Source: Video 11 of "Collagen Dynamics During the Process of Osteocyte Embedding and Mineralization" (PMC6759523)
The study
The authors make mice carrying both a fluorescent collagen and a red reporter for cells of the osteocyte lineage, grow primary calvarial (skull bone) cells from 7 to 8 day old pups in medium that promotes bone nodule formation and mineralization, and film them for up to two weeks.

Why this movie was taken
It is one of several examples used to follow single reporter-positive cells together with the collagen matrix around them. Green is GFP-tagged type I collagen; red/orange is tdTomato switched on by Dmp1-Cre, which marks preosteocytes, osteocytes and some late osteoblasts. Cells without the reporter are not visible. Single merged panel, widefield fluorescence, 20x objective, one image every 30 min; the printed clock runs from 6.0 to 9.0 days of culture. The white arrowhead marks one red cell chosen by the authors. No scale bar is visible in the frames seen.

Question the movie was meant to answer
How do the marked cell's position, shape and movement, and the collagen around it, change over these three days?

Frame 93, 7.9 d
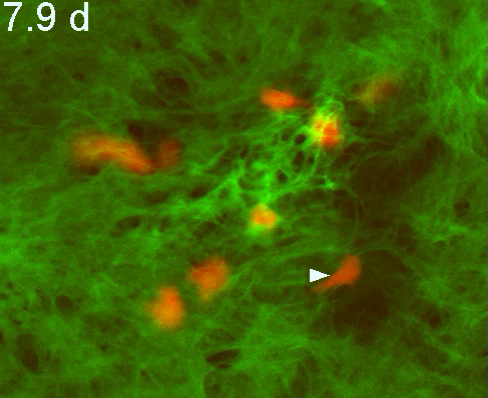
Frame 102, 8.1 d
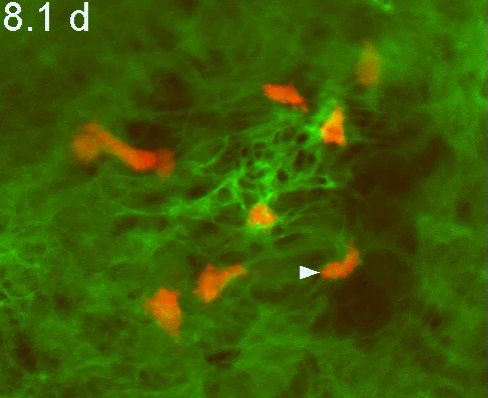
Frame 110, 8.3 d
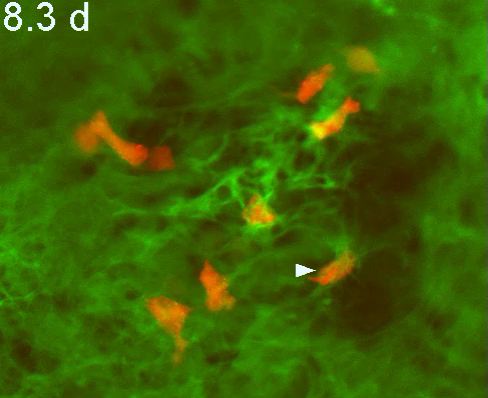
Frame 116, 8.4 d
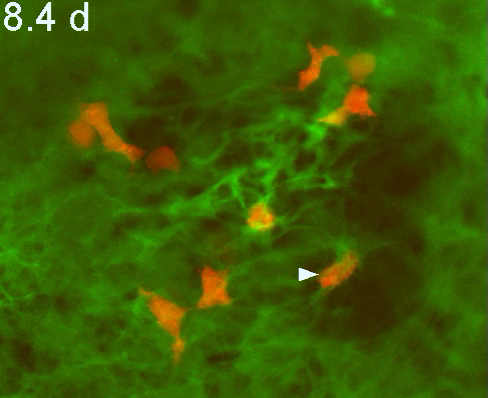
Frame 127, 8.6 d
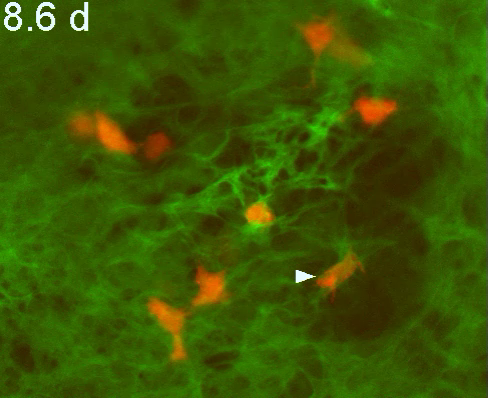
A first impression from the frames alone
The marked cell gains a lasting GFP-collagen coat just as it stops travelling. Frames: little GFP exceeded background over the cell while it roamed. From about 7.9 to 8.2 d GFP rises over the body, follows its outline, turns mesh-like and stays to 9.0 d, while net travel nearly stops. Known: osteocytes become surrounded by collagen that they and neighbouring osteoblasts deposit. Inference: the cell may build a coat that tethers it, or stop for another reason and then collect fibrils. The far-end cells left their collagen behind when they moved, so retention here is notable. Widefield cannot tell coat from intracellular collagen or overlying fibres.

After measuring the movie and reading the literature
Collagen gathers over a bone cell as it stops
One wandering future bone cell slowed first, then over about five hours gained a lasting layer of glowing collagen over its body and stopped, which is the example its authors published as "collagen entrapment"; five other stopping cells did not show a comparable gain.

The limits first. The claim rests on one cell. With one rule applied to five movies I found six cells that stop, and only the marked one gained clearly in GFP; the other five changed by -13 to +13 units. Those movies mostly show other embedding routes, so they do not refute entrapment, but the pattern was not repeated. Cause and depth cannot be tested here.

What is seen: a red, osteocyte-lineage cell roams for about a day and a half and ends fixed at the edge of a collagen-poor space. GFP over it, above its surroundings, stays near 4 units until about 7.9 d, clearly rises at frame 96, reaches half at frame 98 and stays near 30 to the end. With the stated gamma undone, the cell becomes twice as bright in GFP as the ring around it. Nearby red cells have less, and inside the cell green does not follow red, so red leak and a shared scaling change are not enough.

Two details need correcting. The abrupt mesh look at frame 102 comes with a focal step; the rise before it and the excess after it do not. And the cell overlapped bright GFP around frames 8-12 while roaming, then lost it. What is special later is that the overlap lasts.

Order bears on cause. Slowing began before the GFP rise in 8 of 8 fits; the final drop followed the rise in only 6 of 8. Collagen that is visible here therefore did not start the slowing. It may have helped with the last stop, but one widefield cell cannot separate tethering from collagen gathering on a cell that is stopping anyway, nor say whether fibrils wrap it, lie over it or were pulled from the bundle at its upper end.

The paper reports this event. Movie 11 is its example of collagen entrapment around 8 to 8.1 d; Figure 6A shows the cell and plots its speed; Figure 7 counts the route and S3 gives ten more speed profiles. Figures 4, 5 and S2 do not show GFP on a cell against its speed. The authors favour neighbours as the source. The finding and the tether idea are therefore not new.

One small point is left: the figure's "trapped" label starts near 40 h, about 7 h before the GFP rise. The decisive test is confocal imaging of raw GFP over many entrapped cells aligned to slowing, with collagen secretion blocked: if cells still slow without the coat, entrapment is not the cause.

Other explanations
1. Focus or display change: explains the sudden mesh look at frame 102, not the rise in frames 93-101 nor the excess that lasts after sharpness partly recovers. As sole cause about 7%.
2. Red leaking into displayed green: other cells at R 140-160 have a median excess of 9 and the slope of excess on red is 0.18; it may supply up to a third of the 31. As main cause about 3%.
3. The cell slid under or over, or pulled across, existing collagen: it sits at the nodule edge and a bright bundle runs into its upper end. The dim free footprint argues against a fixed strand, not against a pulled one. About 20%, overlapping the best explanation.
4. Collagen inside the cell: mesh texture and no correlation with red argue against even filling; the authors report none inside red cells. About 10%.
5. First slowing caused by differentiation or crowding, with GFP a consequence or companion: favoured by the order of events, about 50%; early fibrils too faint or blurred (frames 72-84) to see remain possible.

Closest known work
Nearest: PMC6759523 (source, opened in part): same cell, same event, same interpretation; left over is only the measured order of slowing and GFP rise in this one cell.
PMC4420268 (opened, passages): Dmp1-GFP cells move more with PTH while fully embedded cells did not appear to respond; links embedding to low motility, no live collagen.
PMC8315029 (opened, passages): osteocytes build mineralised bone structure; I saw no single-cell arrest in the passages read.
PMC10863643 (not opened, search listing only): IDG-SW3 osteocyte morphogenesis in alginate-collagen gels.
The "buried alive" papers the source cites (Palumbo 1990, Nefussi 1991, Franz-Odendaal 2006) were seen only as citations.

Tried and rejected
First centre/edge and linear-intensity table was contaminated by the white arrowhead (red-green r up to 0.95) and replaced by; the excess trace and onset in a check use arrowhead-excluded masks and stand.
A general rule that slow cells carry more GFP was tested in 5 movies with arrowheads masked: rho -0.40 (main), -0.32 (V13), -0.37 (V12), -0.08 (V14), 0.06 (V9). Windows are not independent, two movies show nothing, and V13 gave -0.05 under an earlier looser masking and shorter tracks; not claimed. Against the link, in the main movie 2 of 18 fast windows also had excess above 25, and 9 of 20 slow ones did not; one upper cell reached 46 while moving 3.9 px/h.
No exact arrest time is claimed: fits vary (single step frame 81; two-step 11-77 and 44-116). Drift is not the cause: 6.5 and 6.8 px in total, and corrected speeds are nearly the same outside the blurred frames.

